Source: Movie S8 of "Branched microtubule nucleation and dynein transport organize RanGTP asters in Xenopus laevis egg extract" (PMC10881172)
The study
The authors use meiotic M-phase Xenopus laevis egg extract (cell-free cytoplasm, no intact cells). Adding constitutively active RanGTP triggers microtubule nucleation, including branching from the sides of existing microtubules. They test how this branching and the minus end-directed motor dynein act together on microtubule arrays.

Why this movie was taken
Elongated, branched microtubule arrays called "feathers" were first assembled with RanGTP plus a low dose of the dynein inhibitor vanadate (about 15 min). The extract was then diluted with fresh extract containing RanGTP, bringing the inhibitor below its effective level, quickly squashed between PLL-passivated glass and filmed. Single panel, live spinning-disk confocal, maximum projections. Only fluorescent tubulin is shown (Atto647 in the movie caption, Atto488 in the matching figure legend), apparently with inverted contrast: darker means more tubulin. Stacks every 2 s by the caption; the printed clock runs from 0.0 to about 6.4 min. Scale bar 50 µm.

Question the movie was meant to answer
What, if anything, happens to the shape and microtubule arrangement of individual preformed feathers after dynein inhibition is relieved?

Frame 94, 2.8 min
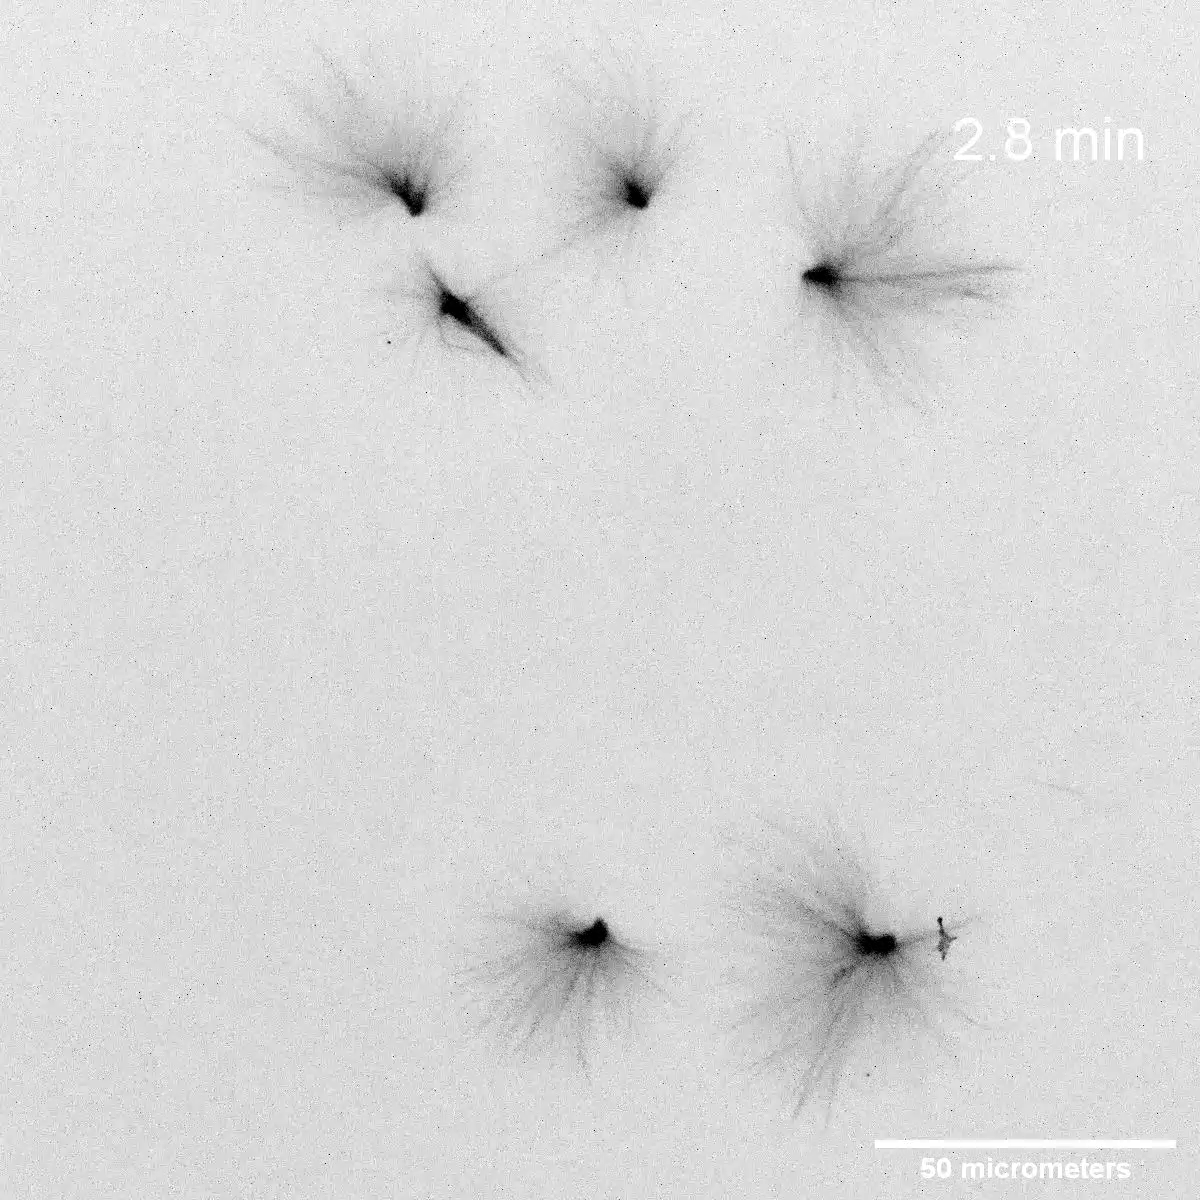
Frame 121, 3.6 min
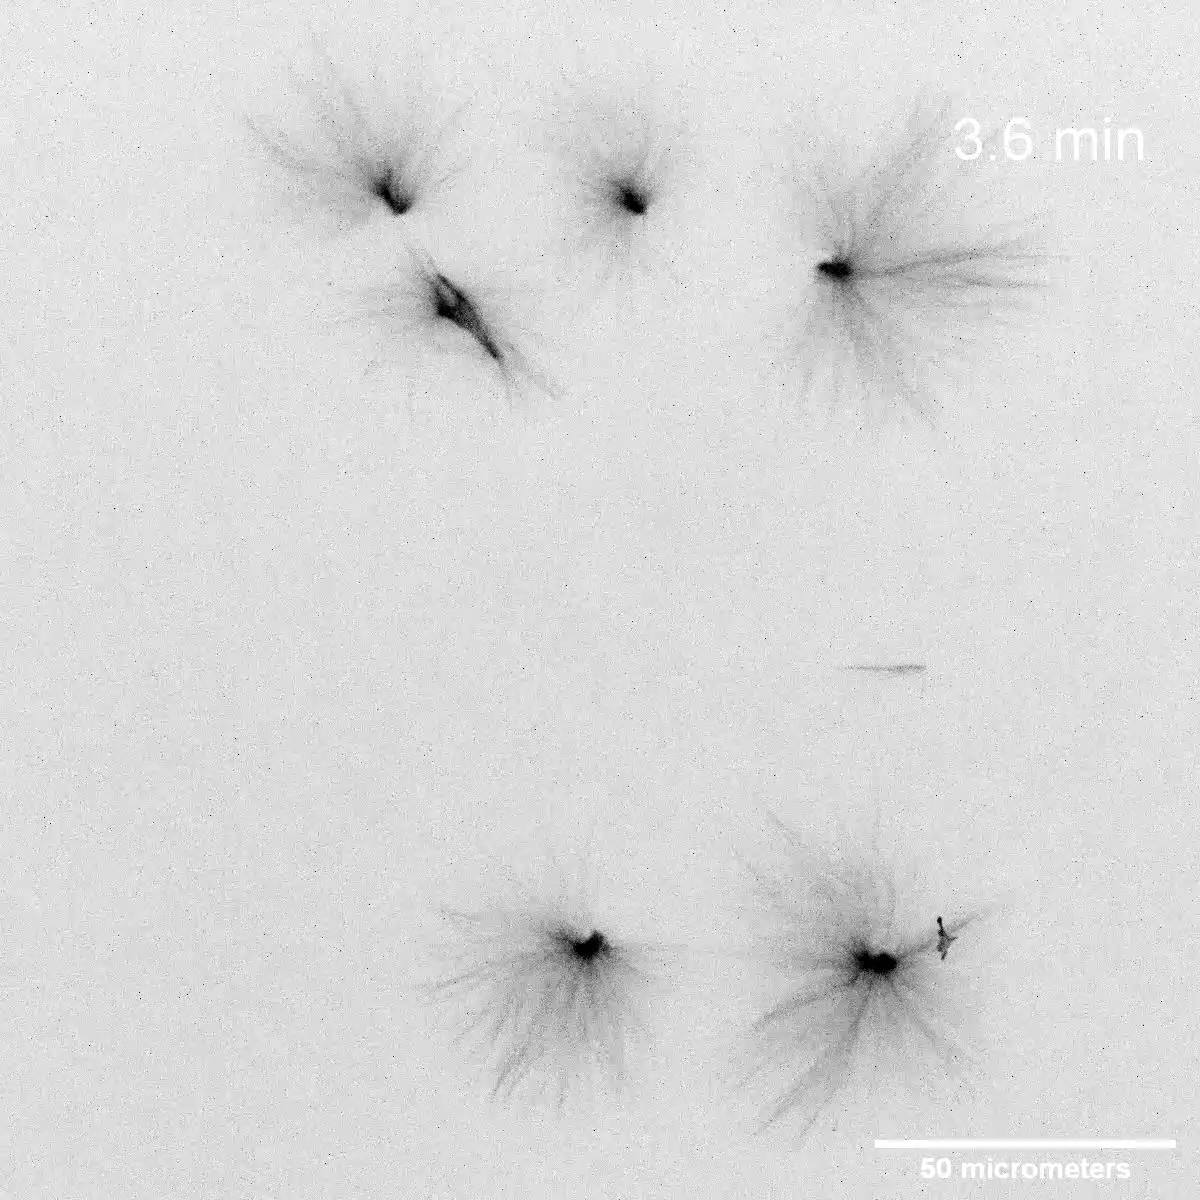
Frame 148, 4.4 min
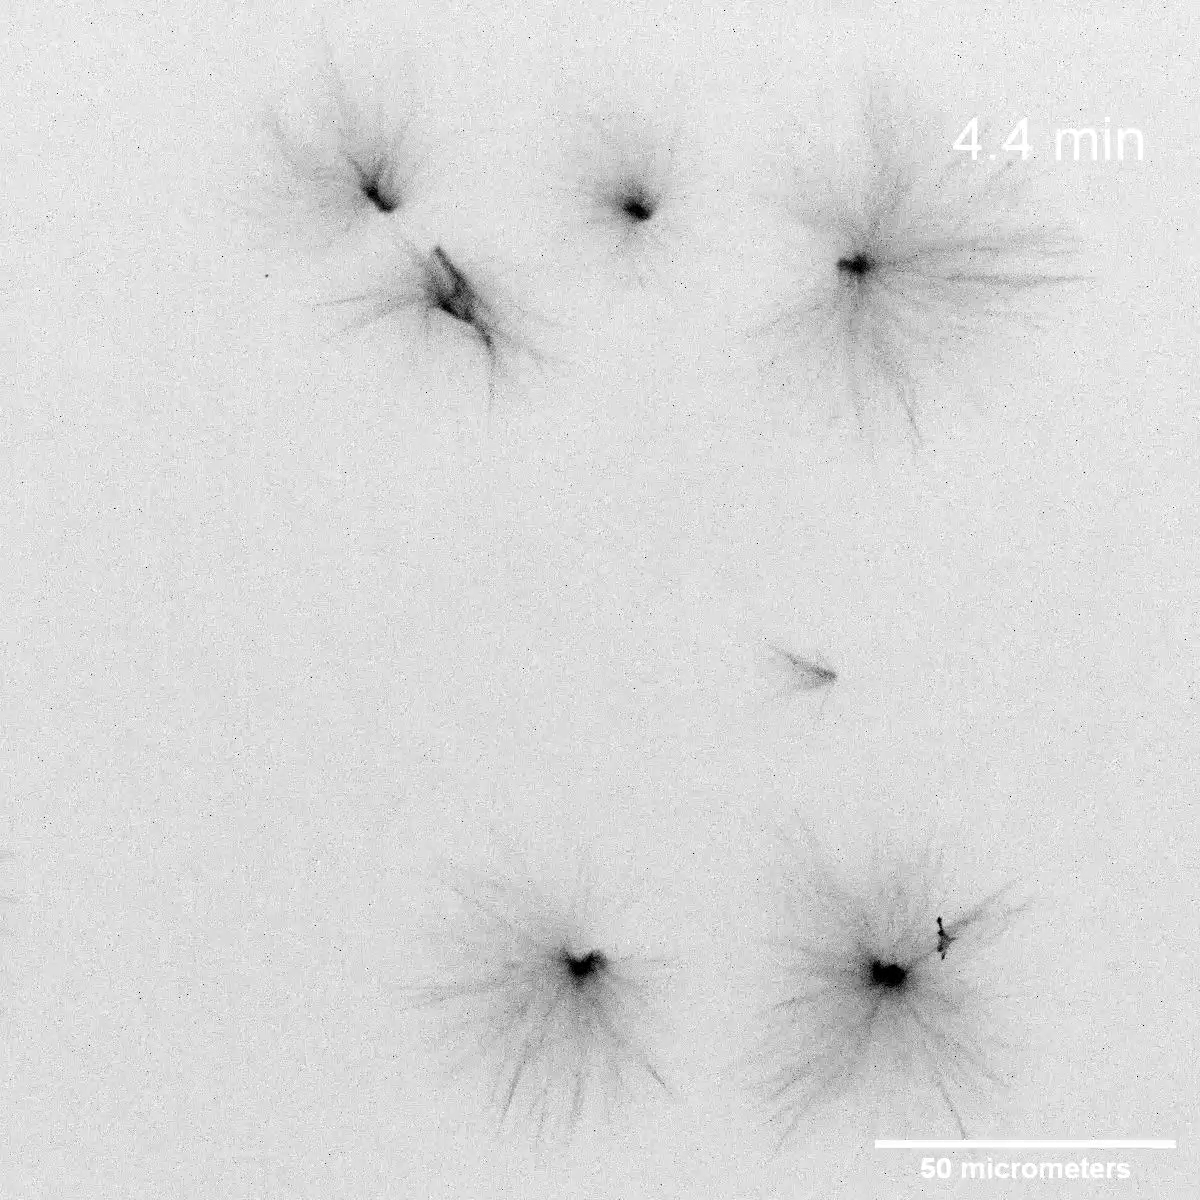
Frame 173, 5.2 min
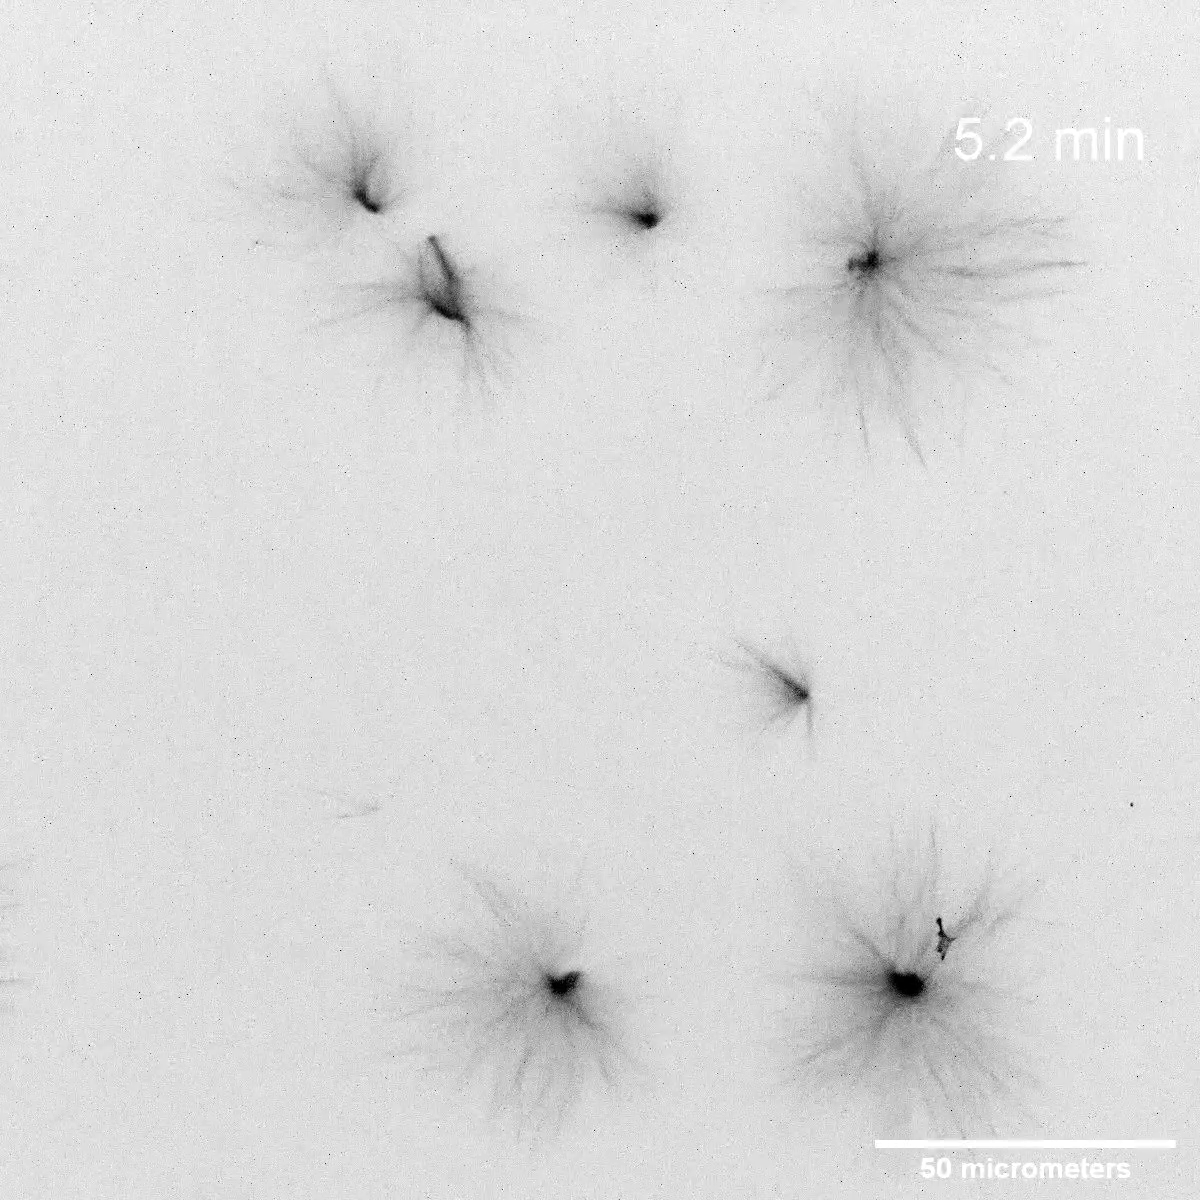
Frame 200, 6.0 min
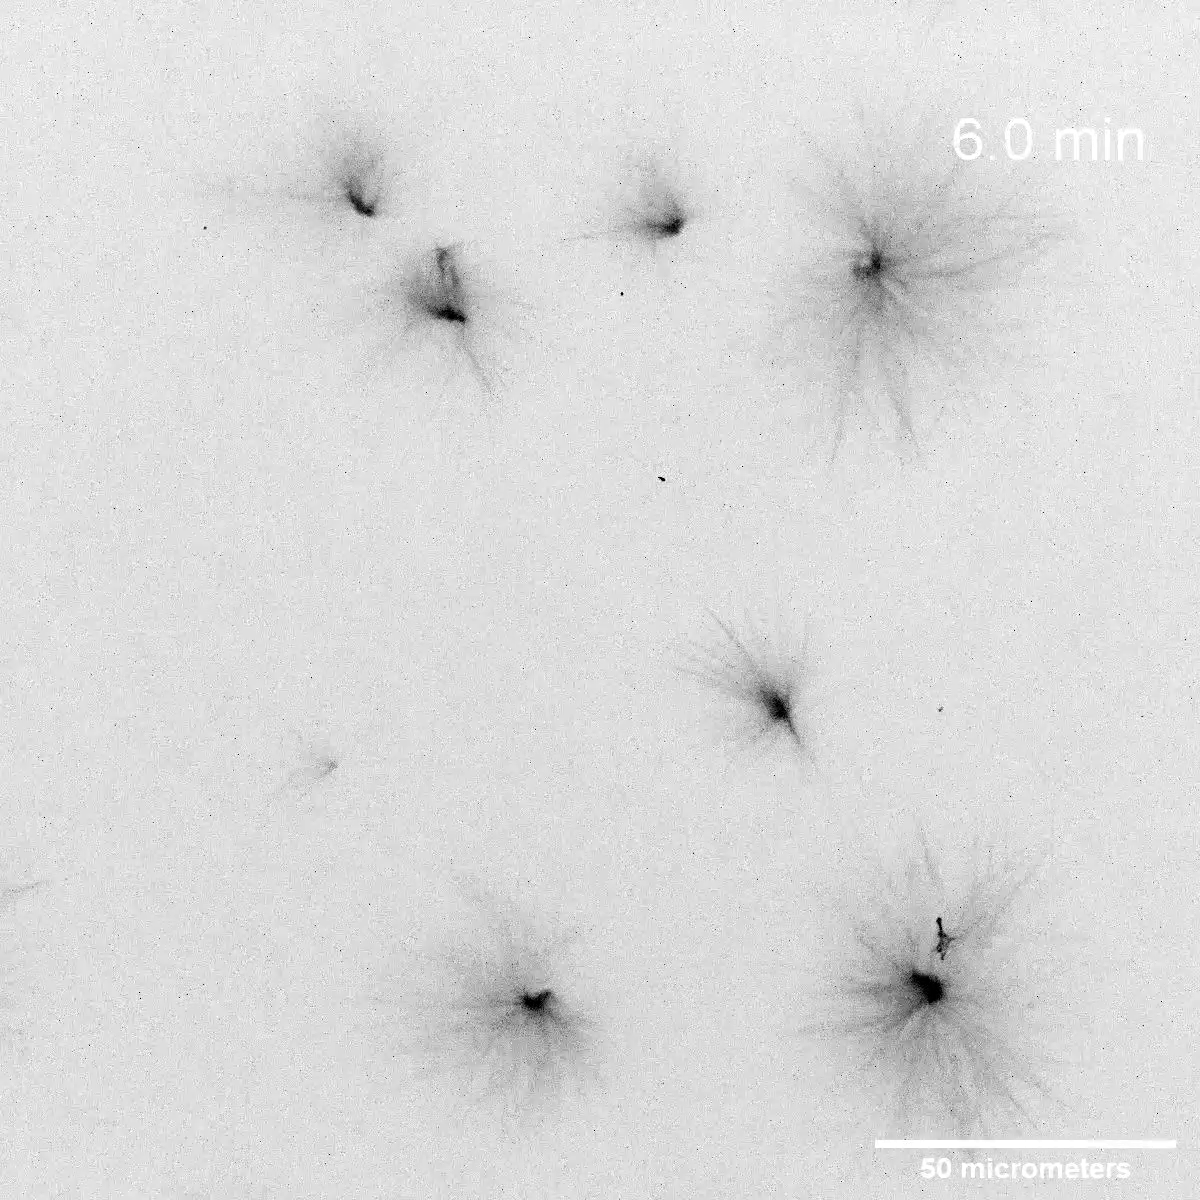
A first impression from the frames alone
The array reverses its layout: a thick bundle ends up on the opposite side of the dense focus. Seen: at 2.8 min the dense region is at one end, with the shaft pointing away from the V-shaped array. By 5.2 min the dense focus is in nearly the same place, the old shaft has mostly gone, and a blunt stub about 10 µm long projects from the other side, toward the V-shaped array. In between, the shaft opens into two bands that shift past each other. The notes describe a persistent stub and late focusing, but not that the two sides have swapped. Inference: the array held bundles of opposite polarity, and motors slid one through the focus. That would explain why it sorted late. Alternatives are pulling along the strand that reached the V-shaped focus, or loss of the old shaft with separate growth on the other side.

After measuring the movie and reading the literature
Microtubule array's thick arm switches sides of focus
In one of eight microtubule arrays in the movie, released from motor inhibition, a thick arm came out of one side of the bright focus as the arm on the other side disappeared at the same rate, probably partly by bundles sliding past each other.

The swap is real, but it is one array: 1 of 8 by eye and 1 of 7 by measurement. The tests that would settle its cause (polarity markers, true speckles, motor inhibition, z data) cannot be run on this movie. The test that could be run, tracking texture inside the bands, supports sliding only in part.

When the array drifts into place it is already compound: a short dense rod lies beside a longer, paler body. By frames 90-104 it has a dense body at the V-facing end and a shaft running away from V, with fine fibres fanning beyond the shaft's dark tip. At about frame 112 a narrow, blunt band emerges from the dense body towards V. By frames 176-178 the old shaft's end has reached the focus, and the V-side arm is 13 µm long. Relative to the focus, between frames 116 and 176 one arm lengthened at 77 nm/s (95% interval 74-80) and the other shortened at 78 (68-88). Tubulin on the V side relative to the other rose from 0.26 to 4.8; six other arrays, measured the same way, never passed 1.

Texture tells a weaker story. While the new tip advanced 6.8 µm, texture inside its band advanced 3.9-5.0 µm; while the old shaft's end retracted 5.8 µm, texture inside it moved 1.2-3.3 µm, often poorly matched, and the focus moved 1.1 µm. So the upper band moved past the focus, but an intact shaft passing through is not shown. Growth at one end and loss at the other may contribute, and the equal rates could be partly coincidence.

I infer that bundles of opposing polarity were being sorted, with dynein drawing minus ends together. A plus end-directed motor pushing out a second vertex, as in a brief mini-spindle, fits the blunt tip and barrel-like bands, though the tip later falls back. Loss plus separate growth is also a serious rival.

The passages read say all feathers became asters, and the figures illustrate single-vertex cases. I found no mention of this inversion. Nearest opened is PMC3762337, on dynein sliding antiparallel microtubules. What is left as new is one example in a released feather. EB1 comets and sparse speckles on two-ended feathers, with and without kinesin-5 inhibition, would decide.

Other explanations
1. Outward antiparallel sliding (kinesin-5 type), with A a second minus-end vertex and A-F a transient mini-spindle: about 20%. For: from about frame 140 the bands form a barrel-like loop, and A is blunt with few fibres beyond it; fits upper-band sliding; the paper reports later mini-spindles. Against: little astral array at A; A falls back towards F after frame 188.
2. Old shaft depolymerizes while an arm grows on the other side: about 22%, raised after a check. For: lower-shaft texture moves only 20-57% of its edge; final jump at B without texture motion; part of A's advance unmatched. Against: 56-73% of A's advance is matched by texture; total signal changes smoothly.
3. Two unattached arrays at different depths passing in projection: about 8%. Against: B merges with F and the parts stay joined; tilt alone does not move an arm through F. Not excluded without z data.
4. Pulling by the strand from the V array: about 5%. For: A and V approach; a strand is visible at frames 96-174. Against: the strand passes left of A, while the bar rotates upright, 50 to 72 degrees, as V moves left.

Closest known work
Nearest opened, besides the source: PMC3762337 (opened, passages). Same: dynein crosslinks and slides antiparallel microtubules, and it cites dynein-driven fusion of two spindles in extract (Gatlin et al. 2009). Differs: purified microtubules and cells, no released feather.
- PMC10881172 (opened, source): same movie and proposed motor action; describes single-vertex feathers widening into asters.
- PMC10284841 (opened, passages): branched networks near chromosomes organized by dynein and Eg5 into spindles; no arm swap in the passages read.
- Gatlin et al. 2009, PMC2709244 (tried, not in the open collection): probably closest in kind by its title; not read.
- PMC4739764 (abstract only): dynein is needed to turn mixed to uniform polarity in axons.
Left as new: one example of a feather-derived array whose thick arm changes sides of the focus during release.

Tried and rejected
- My first reading, one intact shaft of about 17 µm sliding rigidly through the focus, was withdrawn: texture follows only part of either edge and A-B is not rigid.
- The earlier slope errors (1-4 nm/s) ignored serial correlation; block-bootstrap intervals replace them.
- Texture windows including the tip correlate at 0.92-0.96 but are edge-driven, so interior windows are used. Results still vary with window and lag.
- First debris measurement gave no value (wrong box and threshold); repeated in a check.
- Fine diagonal streaks in the tip-anchored kymograph look like fixed camera or codec pattern; a fixed-pattern estimate was subtracted before tracking.
- The bright notch in the upper band looks like a crotch between bands, not a material mark.

